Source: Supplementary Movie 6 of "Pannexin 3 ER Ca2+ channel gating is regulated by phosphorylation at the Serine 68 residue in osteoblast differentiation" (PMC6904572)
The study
The authors ask how Panx3 channels, which can act as hemichannels, gap junctions and ER calcium channels, are gated. They mutate candidate phosphorylation sites and test the mutants in C2C12 cells, a mouse line used here as an osteogenic model.

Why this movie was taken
It is one of three FRET movies of cells given ATP: normal Panx3, normal Panx3 with apyrase, and this one, Panx3 with serine 68 changed to alanine (Ser68Ala), without apyrase. Cells were transiently co-transfected with CFP-Ser68Ala and Ser68Ala-YFP. CFP (donor) is excited at 458 nm and shown in cyan; the YFP-channel (acceptor) emission is shown in green. The CFP/YFP emission ratio is used as a readout of Panx3 protein conformation. Single panel, confocal, middle plane of the cells. Imaging was for 30 s after ATP; the frame interval, the exact moment of ATP addition in the file and the scale are not given.

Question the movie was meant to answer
Does the cyan or green signal of the Ser68Ala protein change over time in cells given ATP, and if so, where and how?

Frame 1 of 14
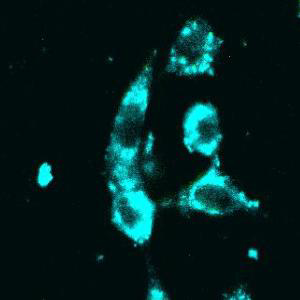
These C2C12 cells are making Panx3 subunits that cannot be phosphorylated at position 68, because alanine replaces the serine. Some subunits carry CFP and others YFP, so a channel that assembles both can pass energy from excited CFP to nearby YFP. If gating moves the tags apart or turns them, CFP emission should rise and YFP emission fall, or the reverse if they come closer. In earlier work on Panx3, extracellular ATP acted through P2 receptors and PI3K-Akt signalling to open Panx3 as an ER calcium channel. The experiment asks whether ATP still changes the protein's conformation when Ser68 cannot accept a phosphate.

At this point the mutant protein is well expressed. CFP fills the cytoplasm around dark nuclei, most densely beside them, which suggests ER and probably Golgi. No separate plasma-membrane line stands out, though the intense cytoplasmic signal could hide one. The uppermost cell instead holds CFP in clumps around its edge, perhaps vesicles or aggregates of overexpressed protein. YFP emission is barely visible beyond faint traces at some cell edges, so donor emission dominates. That fits weak energy transfer, but low acceptor expression or display scaling would look the same. Whether ATP has already arrived is unknown, so this frame is only a starting reference.

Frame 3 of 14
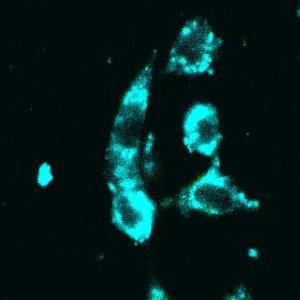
The Ser68Ala channels show no conformational response that spreads across the cells, although the recording is briefly disturbed here. CFP emission holds within about 5% of its start in the ER-rich cytoplasm of most cells, but at frame 3 it dips by about 10% in the triangular cell and by about a quarter in the two cells cut off by the field edge, where YFP becomes slightly easier to see. Donor down with acceptor up would fit tags moving closer. However, total emission falls there and a nearby extracellular speck dims too, so a momentary focus or stage disturbance is the likelier cause, perhaps from adding ATP.

The companion recording of normal Panx3 shows what a response looks like: at its frame 3, displayed CFP drops to about a third and YFP rises in nearly every labelled region, as if ATP brought the tags together or turned them. In the mutant, YFP stays a trace along the triangular cell's margin and in its thin process. If ATP arrives at the same point here, the difference fits a channel that needs the phosphate, but the moment of addition is not marked. The uppermost cell's clumps stay at its periphery, with no sign of protein moving to a new compartment.

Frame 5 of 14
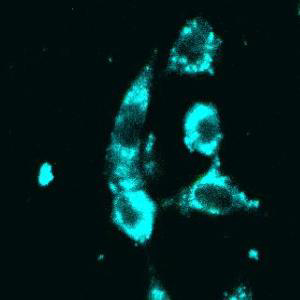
The Ser68Ala channels still show no conformational response, and the dip of the last frame reverses. The two cells at the field edge regain their starting CFP by frame 4 and the triangular cell recovers most of its loss, while the whole field settles slightly to one side. A real gating change in just those cells should have lasted and spread to their neighbours, so the quick recovery together with the shift supports a mechanical disturbance. The normal-Panx3 and apyrase recordings also jump between frames 3 and 4, so ATP was probably added about here in all three, though that is an inference.

Normal Panx3 is still strongly responding over the same frames, with high YFP and reduced CFP. In the mutant, CFP stays about 5% below its start in most cells, including the dim cytoplasm of the elongated cell, where a change would not be hidden by saturation, and YFP remains a trace in the triangular cell. No paired change appears. The uppermost cell keeps its protein in peripheral clumps, so the mutant is not visibly redistributing. The steadiness fits a channel that needs Ser68 phosphorylation, provided ATP reached these cells.

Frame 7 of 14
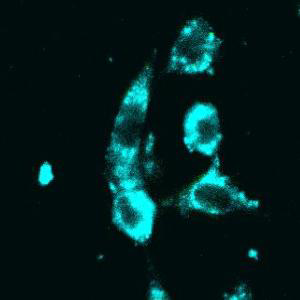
The Ser68Ala channels reach the middle of the movie without a conformational switch, but their CFP emission is now falling slowly and steadily. It is about 8% below its start across the cells, with a larger loss of about 15% in the triangular cell, and the elongated cell's dim cytoplasm has also lost some. YFP does not rise in exchange: it stays a faint trace along the triangular cell's upper margin. The YFP at the tip of one peripheral clump in the uppermost cell has been there since the start, so it is a stable feature rather than a new response. A slow donor loss without acceptor gain points to bleaching or focus drift rather than tags moving closer.

If ATP arrived near frame 3, its P2 receptors should by now have been engaged; osteogenic C2C12 cells do respond to ATP through P2Y2 and P2X7 (PMC8248741). Akt phosphorylation often builds more slowly. Even so, the normal Panx3 recording has already shown its YFP rise and lost most of it by this frame number, so the movie is long enough to show such a response, if the frame intervals match.

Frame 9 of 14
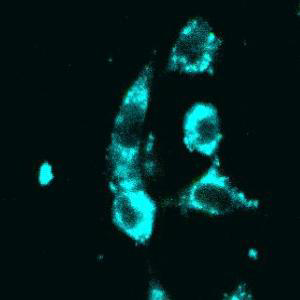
The Ser68Ala channels still give no sign of a conformational switch, while CFP emission continues to decline in every cell. It is about 13% below its start overall, and the triangular cell has lost about a quarter. The saturated perinuclear area is shrinking as well, so the dense ER-rich regions are not spared. Tags moving closer together could quench the donor this way, but YFP emission should then rise in the same places, and it stays a faint trace along the triangular cell's margin. Extracellular debris, which has no channel gating, fades too. Bleaching under repeated 458 nm excitation is therefore the likelier cause, perhaps with some focus drift, since the loss is uneven between cells.

The protein also stays where it was, in the perinuclear ER-rich cytoplasm and the uppermost cell's peripheral clumps, so nothing suggests the mutant is being moved to the plasma membrane. In the normal Panx3 recording, donor loss came with a large acceptor gain and the donor then largely recovered. The mutant's one-way donor loss is a different behaviour, although a small response could be hidden beneath it.

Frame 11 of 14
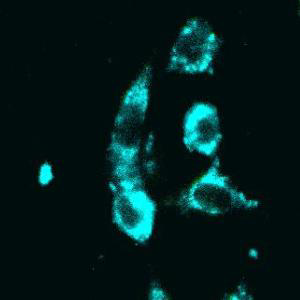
The Ser68Ala channels still show no paired donor-acceptor change, and CFP emission is now about a fifth below its start. The loss is easiest to see in the small fragment beside the elongated cell, in the triangular cell, where about a third has gone, and in the uppermost cell's clumps. Dense perinuclear regions lose signal as well, as their saturated core keeps shrinking, but saturation makes their decline look smaller. YFP does not rise where CFP falls: it remains a trace along the triangular cell's upper margin, and its thin process is faint in both signals. Closer tags should have dimmed the donor and brightened the acceptor, so the gradual loss shared by separate cells and extracellular debris fits bleaching, with or without slow focus drift, better than gating.

The mutant also stays in the perinuclear ER-rich cytoplasm and peripheral clumps. The apyrase recording of normal Panx3, in which added ATP should be broken down, shows the same pattern of falling CFP without a YFP rise. That makes the decline unlikely to be an effect of ATP or of losing Ser68, although a small response could still be hidden under it.

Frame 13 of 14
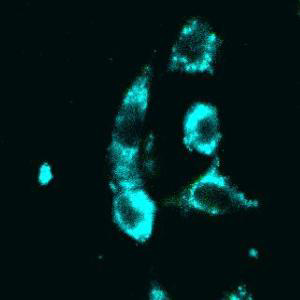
The Ser68Ala channels come near the end of the recording without a convincing conformational switch. CFP slips further in all cells, to about three quarters of its start, and by about 40% in the triangular cell and the fragment beside the elongated cell. The dense perinuclear regions follow, with only about half of their originally saturated area still saturated. YFP becomes slightly easier to see along the triangular cell's margin, in its thin process and at the elongated cell's tip.

Less donor with more acceptor could mean that the tags move closer. However, the YFP gain in the triangular cell is only a percent or two of the rise seen with normal Panx3, and it comes late and at faint edges, whereas the normal rise was abrupt and filled the cells. More likely, fading CFP makes steady YFP, weakly excited by 458 nm light itself, or autofluorescence easier to see, though a small local change in packing cannot be ruled out. The mutant also stays in its original compartments. These cells thus lack the large response of normal Panx3, which is consistent with gating that needs Ser68.

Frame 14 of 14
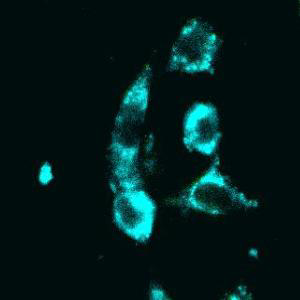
The Ser68Ala channels end the recording with mostly donor emission and only a trace of acceptor, and they show no conformational switch. CFP is about a quarter below its start across the cells. The uppermost cell has lost about a quarter, the round cell about a fifth, and the triangular cell and the fragment beside the elongated cell over 40%. This is a real, one-way decline rather than flicker, and extracellular debris shares it, so bleaching, perhaps with focus drift, explains it best. YFP stays slightly easier to see along the triangular cell's margin, but it does not build further.

The protein also never visibly leaves its starting compartments. Normal Panx3 answers ATP with more acceptor and less donor emission, so the mutant's low starting YFP leaves ample room for that response, and a donor fall of that size would have shown even in saturated regions. The remaining limits lie elsewhere. YFP was weaker at the start here than in the normal recording, so too few acceptors or poorly paired tags could also give a flat result, as could cells that ATP did not reach. The result fits a channel that needs phosphate at Ser68 to change shape, but it does not prove that.

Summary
Panx3 subunits carrying CFP or YFP can transfer energy when they lie close together, so gating that moves the tags should shift donor and acceptor emission in opposite directions. In other work, ATP acts through PI3K-Akt, and Akt signalling phosphorylates Panx3 at Ser68 to open it as an ER calcium channel (PMC7815752). Here alanine removes that site. Imaging covered 30 s after ATP, but timing within it is uncertain, so I give frames.

From frame 1 to frame 14 the mutant stayed in perinuclear, probably ER-rich cytoplasm, and in one cell's peripheral clumps. At frame 3 the cells at the field edge briefly dimmed, and by frame 4 they had recovered and the field had shifted slightly. All three recordings jump between frames 3 and 4, so ATP was probably added about then. No lasting or cell-wide switch followed. CFP instead fell steadily, by about a quarter overall and about 40% in the triangular cell, with extracellular debris fading too. That favours bleaching, perhaps with focus drift. YFP remained a trace.

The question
CFP emission falls slowly in every cell, including the dense perinuclear regions, where saturation makes the loss look smaller. YFP emission stays near its floor, slightly easier to see late at the triangular cell's margin and thin process and the elongated cell's tip. There is no large paired change.

Normal Panx3 behaves differently. At its frame 3, displayed CFP drops to about a third and YFP rises throughout the labelled regions. Both largely return towards their starting levels by about frame 9. With apyrase, normal Panx3 shows only falling CFP, like the mutant. The movie therefore argues clearly against a response of normal size and supports a need for Ser68. It does not prove it: each condition is one field, a small response could be hidden, and both flat recordings begin with less YFP than the responding one, so scarce acceptor is an alternative.

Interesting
First, the mutant sits mostly inside the cells, with no distinct plasma-membrane line. Normal Panx3 in the apyrase recording is also mainly perinuclear, so the mutation need not be the cause; overexpression, the tags or normal ER residence could be. Surface biotinylation and ER and Golgi markers would test this.

Second, the uppermost cell holds its protein in peripheral clumps while its neighbours have more continuous signal. These could be vesicles, lysosomes, aggregates or fragmented ER in a stressed cell. I am confident of the pattern, but it is one cell. Organelle and viability markers, across expression levels, would distinguish these.

Third, YFP is most persistent along the triangular cell's upper margin, from the first frame to the last. Channels there might pack or assemble differently, but direct YFP excitation or autofluorescence is at least as likely; CFP bleed-through and autofluorescence both limit this tag pair for ER proteins (PMC6468510). My confidence is low. Acceptor photobleaching, direct YFP imaging and single-tag controls would test it, and would also show whether these cells had enough acceptor.

